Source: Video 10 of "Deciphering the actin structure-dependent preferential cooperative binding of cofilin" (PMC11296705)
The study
The authors use high-speed atomic force microscopy (HS-AFM) of purified proteins in solution, with analysis of published structures, to study how the helical twist of actin filaments relates to binding of the actin-severing protein cofilin. They compare nucleotide conditions and how tightly filaments are held to the surface.

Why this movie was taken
It is the condition with added inorganic phosphate (Pi) in a set of cofilin-binding experiments. Rabbit skeletal muscle actin filaments lie loosely attached on a weakly positively charged lipid membrane (DPPC/DPTAP 90/10 wt%) in buffer with 75 nM human cofilin 1, 1 mM ATP and 10 mM Pi. There are no fluorescent markers: the image is surface topography, with brighter colour normally meaning greater height. The authors measure peak heights and the spacing between helix crossover points (half helical pitch). Single panel; imaged at 2 frames per second; the printed clock is time after adding cofilin, from 25.0 to 130.0 s. Scale bar 25 nm.

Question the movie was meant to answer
With phosphate present, do the height and half helical pitch of the filaments change over time after cofilin is added, and if so, where?

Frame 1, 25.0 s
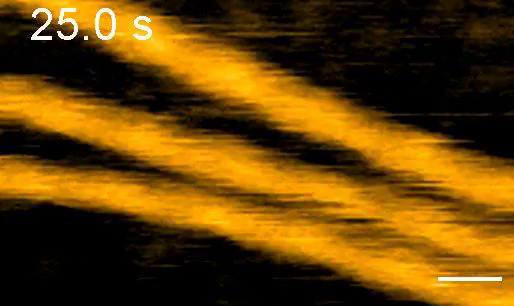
Three actin filaments lie side by side on the membrane, each two strands of actin subunits wound around one another. The strands cross about every 37 nm in bare filaments, so each filament should show several half helical pitches here. The weakly charged lipid holds them loosely, probably leaving them some freedom to twist.

Cofilin binds between neighbouring subunits along a strand. Other work shows that it does so cooperatively, overtwists the filament, shortens the half pitch by about a quarter and makes the decorated stretch roughly 2 nm taller, with severing favoured near the edges of such clusters (PMC4337605). It prefers ADP-actin. At 10 mM, phosphate should refill most of the nucleotide pockets that have released it, keeping subunits in an ADP-Pi-like state that resists cofilin. The experiment asks whether 75 nM cofilin can still gain a foothold, and where.

At 25 s after cofilin addition, all three filaments are continuous across the field, with no breaks. Their height is fairly even, with no distinctly taller stretch, so there is no sign of a cofilin cluster. The faint undulations are helix crests: along the middle and lower filaments they lie about 35–43 nm apart, averaging about 38 nm, the pitch of bare actin. Scan streaks shift single crests by a few nanometres, and a few bound molecules could still escape notice.

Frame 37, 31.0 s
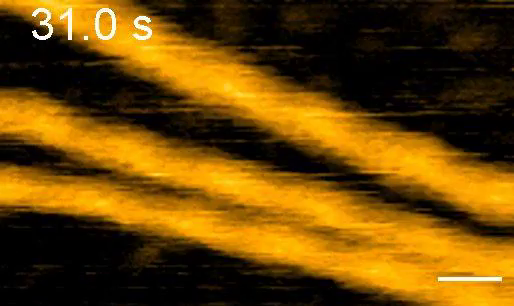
The filaments still show no stable cofilin cluster. All three remain continuous, and no stretch becomes and stays taller. Small high points flash along the uppermost filament, but they appear at different places and fade within about a second. These could be helix crests caught by the tip, noise, or cofilin molecules that bind and leave before neighbours join them; topography alone cannot separate these. A growing cluster should instead stay in place and lengthen, so the result fits, but does not prove, phosphate keeping most subunits in the ADP-Pi-like state that binds cofilin poorly.

Averaged over these scans, the helix gives a bare baseline. Crests on the middle filament are evenly tall and about 38 nm apart, the lower filament reads the same, and all three filaments read 40–42 nm toward the downstream side, probably a shared scan distortion. No half helix is yet shortened.

The filaments do shift by a few nanometres. Much of this shift is shared and so may be stage drift, but the middle and lower filaments also come closer together, blurring the gap between them. That relative movement supports the earlier idea of loose attachment to the lipid.

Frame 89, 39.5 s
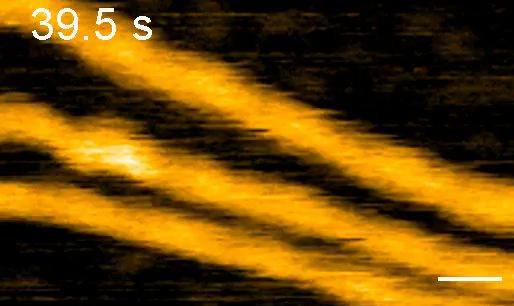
The middle filament has gained what is probably its first cofilin cluster. A taller, slightly wider stretch appears between 33.5 and 35.0 s and stays at the same place on the filament through 39.5 s, unlike the earlier flashes. It spans roughly 30 nm, close to one half helix, covering one former crest and the trough just upstream of it, and does not clearly lengthen after it appears. If fully decorated, it would hold about ten cofilins. Cooperative binding, where the first cofilins twist the filament and favour their neighbours, would explain such sudden local growth. The distance from the raised crest to the next, still normal, crest downstream falls from about 37 to about 33 nm, while the half helix beyond stays at 38–39 nm. That local shortening supports cofilin over a protein aggregate or a lifted segment, although the change of shape could itself move the raised crest by a few nanometres.

Phosphate therefore probably slows cofilin rather than excluding it, perhaps leaving a patch of phosphate-free ADP subunits as a foothold. The other two filaments gain no lasting tall stretch, and none is severed. The gap between the middle and lower filaments reopens, so their approach was reversible.

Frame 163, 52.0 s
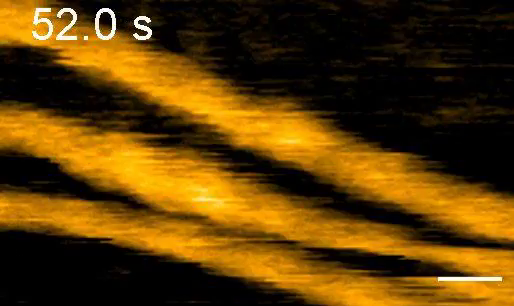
The cofilin cluster on the middle filament has probably grown by about one half helix downstream. The first tall stretch holds its place through 46.0 s with little lengthening. At 46.5 s the next crest downstream rises abruptly, and it then stays tall. A pause and then a quick step fits cooperative binding, in which bound cofilin overtwists the neighbouring actin and helps more cofilin bind. The distance between these two crests had already shortened to about 33–34 nm before the second rose, and it is about 28–30 nm afterwards, against about 37.5 nm when the same crests were bare, so the actin between them is overtwisted. In other work, clusters grow mainly toward the pointed end, where the neighbouring bare half helix is also shortened (PMC4337605); polarity itself is not marked here.

Around 50–51 s the upstream shoulder of the raised stretch sinks, shortening that side by roughly 10–15 nm. Cofilin may have left there, or the helix may have turned under the tip.

A tall spot also appears on the uppermost filament at 50.0 s and remains faintly at 52.0 s, possibly a new foothold. The whole image is dimmer at 52.0 s, so weaker crests in that scan need not mean that cofilin has left. The middle and lower filaments draw together and part again, still loosely held, and no filament is severed.

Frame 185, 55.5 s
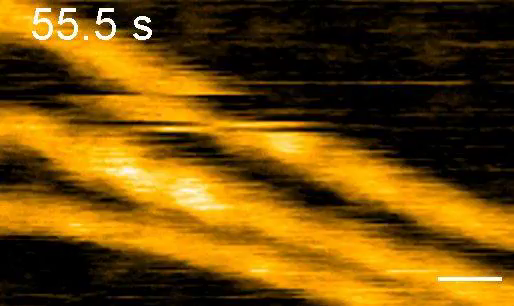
The middle filament's probable cofilin cluster holds without spreading. Both tall crests recover by 53.0 s to the height they had before 52.0 s and stay there through 55.5 s, so the dimming at 52.0 s was not cofilin leaving them. The raised stretch is about 50–60 nm long, roughly two half helices. Actin beyond its edges probably still carries phosphate and resists further binding. The two crests lie about 28 nm apart when scans are averaged, roughly a quarter closer than when bare, which is the overtwist known for cofilin-decorated actin; single scans scatter around this by a few nanometres.

The uppermost filament keeps its tall spot in place throughout, making a second, smaller foothold more likely, though it does not clearly lengthen. At 55.5 s, horizontal jumps beside this spot come from a disturbed scan or a brief filament movement and do not demonstrate severing. The lower filament forms no lasting tall stretch.

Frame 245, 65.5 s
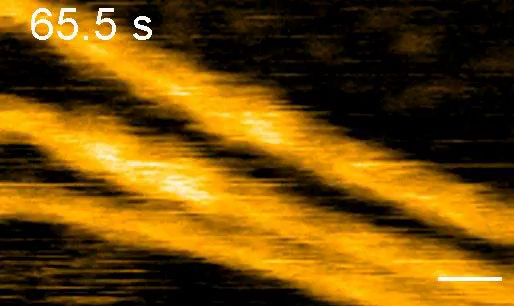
The probable cofilin clusters hold their ground but do not spread, as expected if cofilin stays bound where it has a foothold while phosphate-carrying neighbours resist it. The middle filament keeps both tall crests over the same roughly 50–60 nm, about 29 nm apart. The bare half helix just downstream is shortened too: its far crest keeps normal height but lies only about 28–30 nm from the cluster, where it was about 38 nm away before cofilin bound. The crest beyond that has moved toward the cluster with it, so the downstream filament has probably turned to take up the added twist, which loose attachment would allow. Upstream, the bare half helix stays near its normal length where it can be read. In other work this asymmetry marks the pointed-end side of a cluster (PMC4337605), so downstream is probably pointed. Overtwist alone evidently does not make cofilin bind at once.

The uppermost filament is continuous again soon after 55.5 s, confirming that the jumps were not severing. Its tall spot persists, strengthening the case for a second foothold. It looks longer at 62.0 s but is compact again at 64.0 s, so the lengthening was not sustained. Fainter crests elsewhere on this filament come and go. The lower filament gains no lasting tall stretch and keeps a half pitch of about 37–38 nm, and all three remain unbroken.

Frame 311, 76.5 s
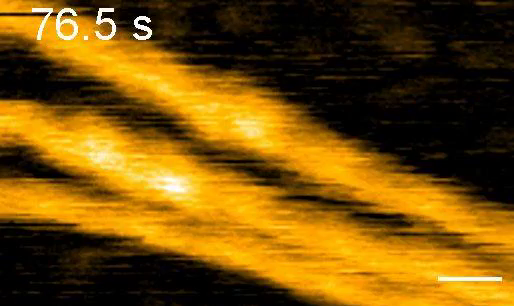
The probable cofilin clusters remain stalled, and none of the filaments is severed. The middle filament keeps both tall crests over roughly the same 50–60 nm, with no steady change in the saddle between them: it fills at 73.0 s but is distinct again at 75.0 s. The crests stay about 29–30 nm apart, so the overtwist is kept while growth waits. Beyond the cluster the neighbouring bare crest is now only a faint shoulder, but the crest after it still lies about 73 nm from the cluster instead of the 80 nm measured before binding, so the bare actin downstream remains overtwisted.

The uppermost filament also keeps its single tall spot without lasting extension. A fainter crest further along it, at 67.5–69.0 s, is lost by 71.0 s, and the lower filament shows only brief flashes. Persistence without spreading fits cofilin retained at a few footholds, with neighbouring actin probably still carrying phosphate.

From 75.0 s part of the uppermost filament lies several nanometres closer to the middle one, partly closing their gap. This again shows loose attachment, not cofilin action.

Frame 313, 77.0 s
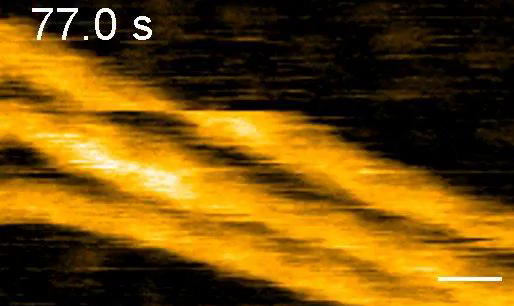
The uppermost filament probably swings sideways on the loosely holding lipid within this half-second, rather than being severed. Its upstream half lies roughly 10–15 nm nearer the middle filament, while the part from the tall spot onward stays in place. The apparent break runs straight along one scan line, as expected if the filament moved while the tip was scanning. Faint marks on the membrane beside it do not clearly shift, which favours filament movement over a jump of the whole scan, but later scans must show whether it is intact.

The middle filament's probable cofilin cluster survives with both crests over roughly the same 50 nm. Its saddle looks filled again, which brings the crests to a slightly closer reading in this one scan, and short streaks appear beyond its upstream end, but both changes are within earlier scan-to-scan flicker, so they do not show new binding or spreading. The tall spot on the uppermost filament also persists.

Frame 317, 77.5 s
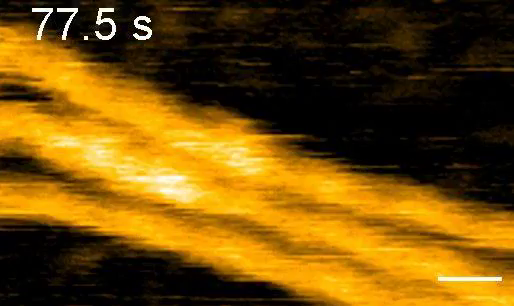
The uppermost filament is intact: it again runs unbroken across the field, so the apparent cut at 77.0 s was sideways movement, not severing. The stretch carrying the tall spot now also lies nearer the middle filament, displaced by roughly 10–13 nm, while the far downstream end barely moves. Thermal bending on the weakly holding lipid probably explains this. If the tip was scanning toward the upstream end, one swing explains both images.

The tall spot travels with the filament, which argues against a bump in the membrane and supports something bound to the actin, probably cofilin, though a local helix crest would also move. It looks longer upstream, but the earlier image cut off that side, so growth cannot be claimed.

The middle filament's probable cofilin cluster keeps both crests over about the same 50 nm, roughly 30 nm apart. The lower filament gains no lasting tall stretch.

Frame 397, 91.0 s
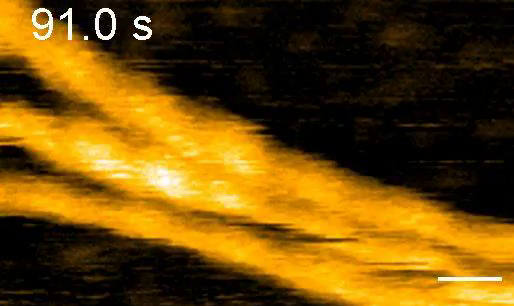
The middle filament's probable cofilin cluster has probably taken another step, ending a stall of about 38 s. The next crest downstream rises at about 84–86 s and stays through 91.0 s, extending the raised stretch from about 50–60 to roughly 70–80 nm. It reaches only part of the full height, while the second crest, until now the leading edge, rises further from about 80 s. This fits a boundary that lies within the newest half helix, only partly filled with cofilin, while the one behind it fills up. Growth enters the half helix that was already shortened while bare, perhaps after its subunits briefly lost their phosphate. However, the uppermost filament lies almost against this site and could add to the apparent height.

The three crests now stand about 25–27 nm apart, against about 38 nm for the same crests before cofilin bound, so the overtwist extends through the new part. The bare half helix beyond them reads about 44 nm, close to its earlier value, so no shortening ahead of the cluster is seen this time.

The uppermost filament's tall spot persists with varying strength and without lasting extension. Its upstream half moves back away from the middle filament, so that swing was reversible. The lower filament gains no lasting tall stretch, and none is severed.

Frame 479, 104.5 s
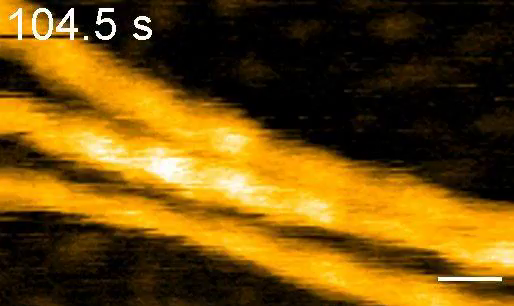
The middle filament's probable cofilin cluster keeps growing downstream. The third crest strengthens to full height between about 95 and 100 s, so that step was real. At 100.0 s a fourth crest rises and is then present in every scan, though lower than the others, lengthening the raised stretch to roughly 105 nm. Again the crest at the old edge fills as the next one starts to rise. Three additions on the same side fit cofilin-induced twist easing binding to the next half helix. If growth follows the pointed-end bias known from other work, that end probably lies downstream.

The crests of the first three half helices stand about 25–28 nm apart. Until 99 s the half helix ahead of the cluster still reads about 42 nm, then its far crest rises and moves to about 29–31 nm away, so twisting and binding arrive together here within the time resolved.

From about 98–100 s the middle filament's downstream part swings against the uppermost one, opening a gap to the lower filament. This coincides with the fourth crest's rise, so contact could add some of its height. The uppermost filament's tall spot persists without spreading, the lower gains none, and all three remain unsevered.

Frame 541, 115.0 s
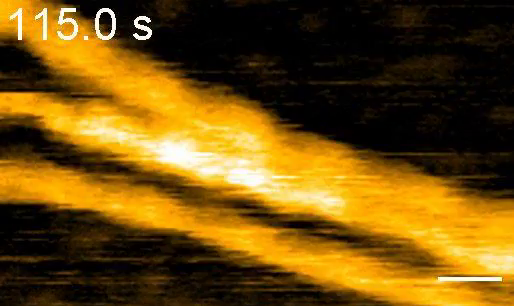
The middle filament's probable cofilin cluster consolidates its latest step without adding another. The fourth crest stays in every scan and rises further, so cofilin at this newest edge is probably filling remaining sites; it looks weaker in some single scans, but never falls back to the level of bare actin. The raised stretch remains about 105–110 nm long. The next crest downstream keeps normal height, perhaps because actin there still carries phosphate, yet it draws closer, from about 35 to about 32 nm from the cluster's edge. The bare half helix ahead is thus again overtwisted before it gains height.

The crests inside the cluster stand about 23–31 nm apart, the closest spacing lying at its upstream end, so the overtwist persists.

The uppermost filament's upstream part jumps sideways in several scans between 109.5 and 111.0 s and is continuous again by 112.0 s, so it was not severed. Its tall spot persists with little change although it lies against the middle filament's cluster. A high spot near the downstream field edge also recurs, but the crowded filaments there prevent calling it a foothold. The lower filament gains no lasting tall stretch.

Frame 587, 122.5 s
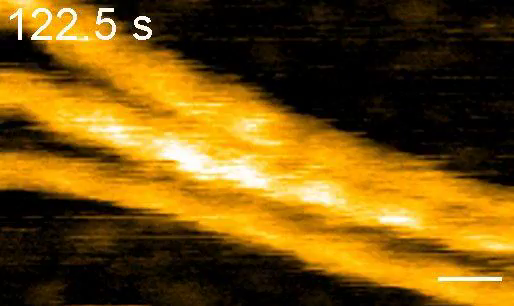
The middle filament's probable cofilin cluster takes another step downstream. A fifth crest rises at about 118 s and stays tall in every scan through 122.5 s, lengthening the raised stretch to roughly 135 nm. At the same time the fourth crest reaches full height, so once more the old edge fills as the next half helix begins to bind. The fifth crest starts lower than the others, as expected of a partly filled boundary. It rises in the half helix that had shortened while still bare, which suggests that overtwist ahead of the cluster helps prepare actin for cofilin. No lasting crest forms upstream of the cluster, so growth remains one-sided, as expected if cofilin-induced twist favours binding toward one end, probably the pointed end.

The five crests stand about 26–30 nm apart, close to the quarter-shorter pitch known for cofilin-decorated actin and well below the bare spacing. Only the stretch with raised crests is this short; the lower filament keeps about 37–39 nm.

The uppermost filament's tall spot remains without spreading. The lower filament drifts closer to the middle one but gains no lasting tall stretch, and none is severed.

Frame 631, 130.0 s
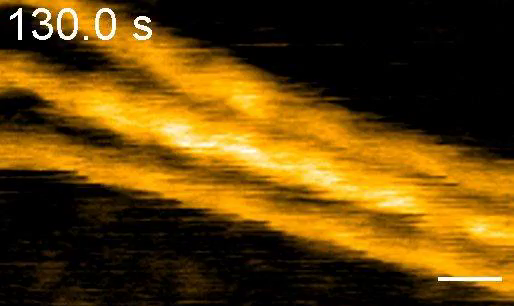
The middle filament's probable cofilin cluster keeps its latest gain: the fifth crest stays in place through 130.0 s and rises a little further. The raised stretch measures roughly 135–140 nm, and its crests stand about 26–31 nm apart, where bare crests on this filament stood about 38 nm apart, so the decorated stretch is overtwisted along its length. The uppermost filament parts slightly from the middle one near the fifth crest, yet that crest persists, so contact alone probably does not explain its height.

A further high spot downstream, faint or absent in some scans, is distinct at 129.0 and 130.0 s and now appears to sit on the middle filament. Lying about 36–40 nm beyond the fifth crest, it could be new binding or a bare helix crest. The dimmer final image does not imply cofilin loss.

The uppermost filament's tall spot persists without spreading, the lower filament gains none and keeps its bare half pitch, and none is severed. Phosphate thus probably leaves cofilin local, stepwise growth on one filament while most actin resists; without a phosphate-free comparison at the same cofilin dose, this movie cannot show how much it slows binding.

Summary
Actin filaments are two-stranded helices. Cofilin binds between neighbouring subunits, and in other work it overtwists the filament and favours its own further binding. Phosphate opposes this, probably by keeping subunits ADP-Pi-like.

At first all three filaments were evenly tall, with a half pitch of about 38 nm. The middle filament gained a lasting tall stretch, probably a cofilin cluster, at 33.5–35 s. A second crest rose at 46.5 s, bringing it to about 50–60 nm. The cluster then stalled for about 38 s. Growth resumed downstream only, with a third crest at 84–86 s, a fourth at 100 s and a fifth at about 118 s. The raised stretch finally spanned about 135–140 nm.

The uppermost filament carried one tall spot from 50 s that never spread lastingly, and the lower filament gained none. The loosely held filaments drifted and swung, notably at 77.0 s, but none was visibly severed. Cofilin is inferred from height and pitch, since it carries no label.

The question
Yes, both change, but locally. Peak height rises along one growing stretch of the middle filament and at one persistent spot on the uppermost; the lower filament shows no lasting rise. The frames at 25.0, 52.0, 77.0, 104.5 and 130.0 s show this progression.

Half helical pitch shortens in the same stretch of the middle filament, from about 38 nm before cofilin bound to about 25–31 nm between raised crests in averaged scans. The lower filament stays at about 37–38 nm over the same part of the field. The bare half helix just downstream also shortens, to about 28–32 nm, during the stall and again before the fifth crest rises. These values carry errors of a few nanometres, because crest shape moves the peaks. The authors' phosphate-free ATP movie on the same membrane shows tall crests over much of the filament bundle by 132–149 s, and filaments break in it, but it has four times more cofilin, so it cannot show how strongly phosphate inhibits.

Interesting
1. Twist ahead of binding. During the stall the bare half helix downstream of the cluster is already short while its crest keeps normal height, and cofilin later binds there. The same precedes the fifth crest, but not detectably the fourth. Overtwist may prepare actin for cofilin, yet it does not suffice, since binding took nearly 40 s to follow. I am fairly sure of the shortening, less of its causal role. Holding the filament more tightly, so that it cannot twist, would test it.

2. One-sided growth in steps. Every crest after the first rises downstream, the last three roughly 17 s apart, and each later edge crest reaches full height about when the next begins to rise. The cluster boundary probably advances through partly filled half helices. In other work clusters grow toward the pointed end, with a shortened bare half helix on that side, even with phosphate (PMC4337605), so downstream is probably pointed. Polarity-marked filaments would test it. What ends the long stall is unknown; local phosphate loss is one possibility.

3. A low dose with unequal results. Earlier AFM work with 10 mM phosphate needed far more cofilin, such as 900 nM, to induce clusters (PMC4337605), yet here 75 nM starts one. In the same solution one cluster grows, one spot persists for about 80 s, and one filament stays bare. Nucleotide state, twist or lipid contact may differ locally, or chance may suffice with three filaments. Many isolated filaments, with varied phosphate and labelled cofilin, would test it.

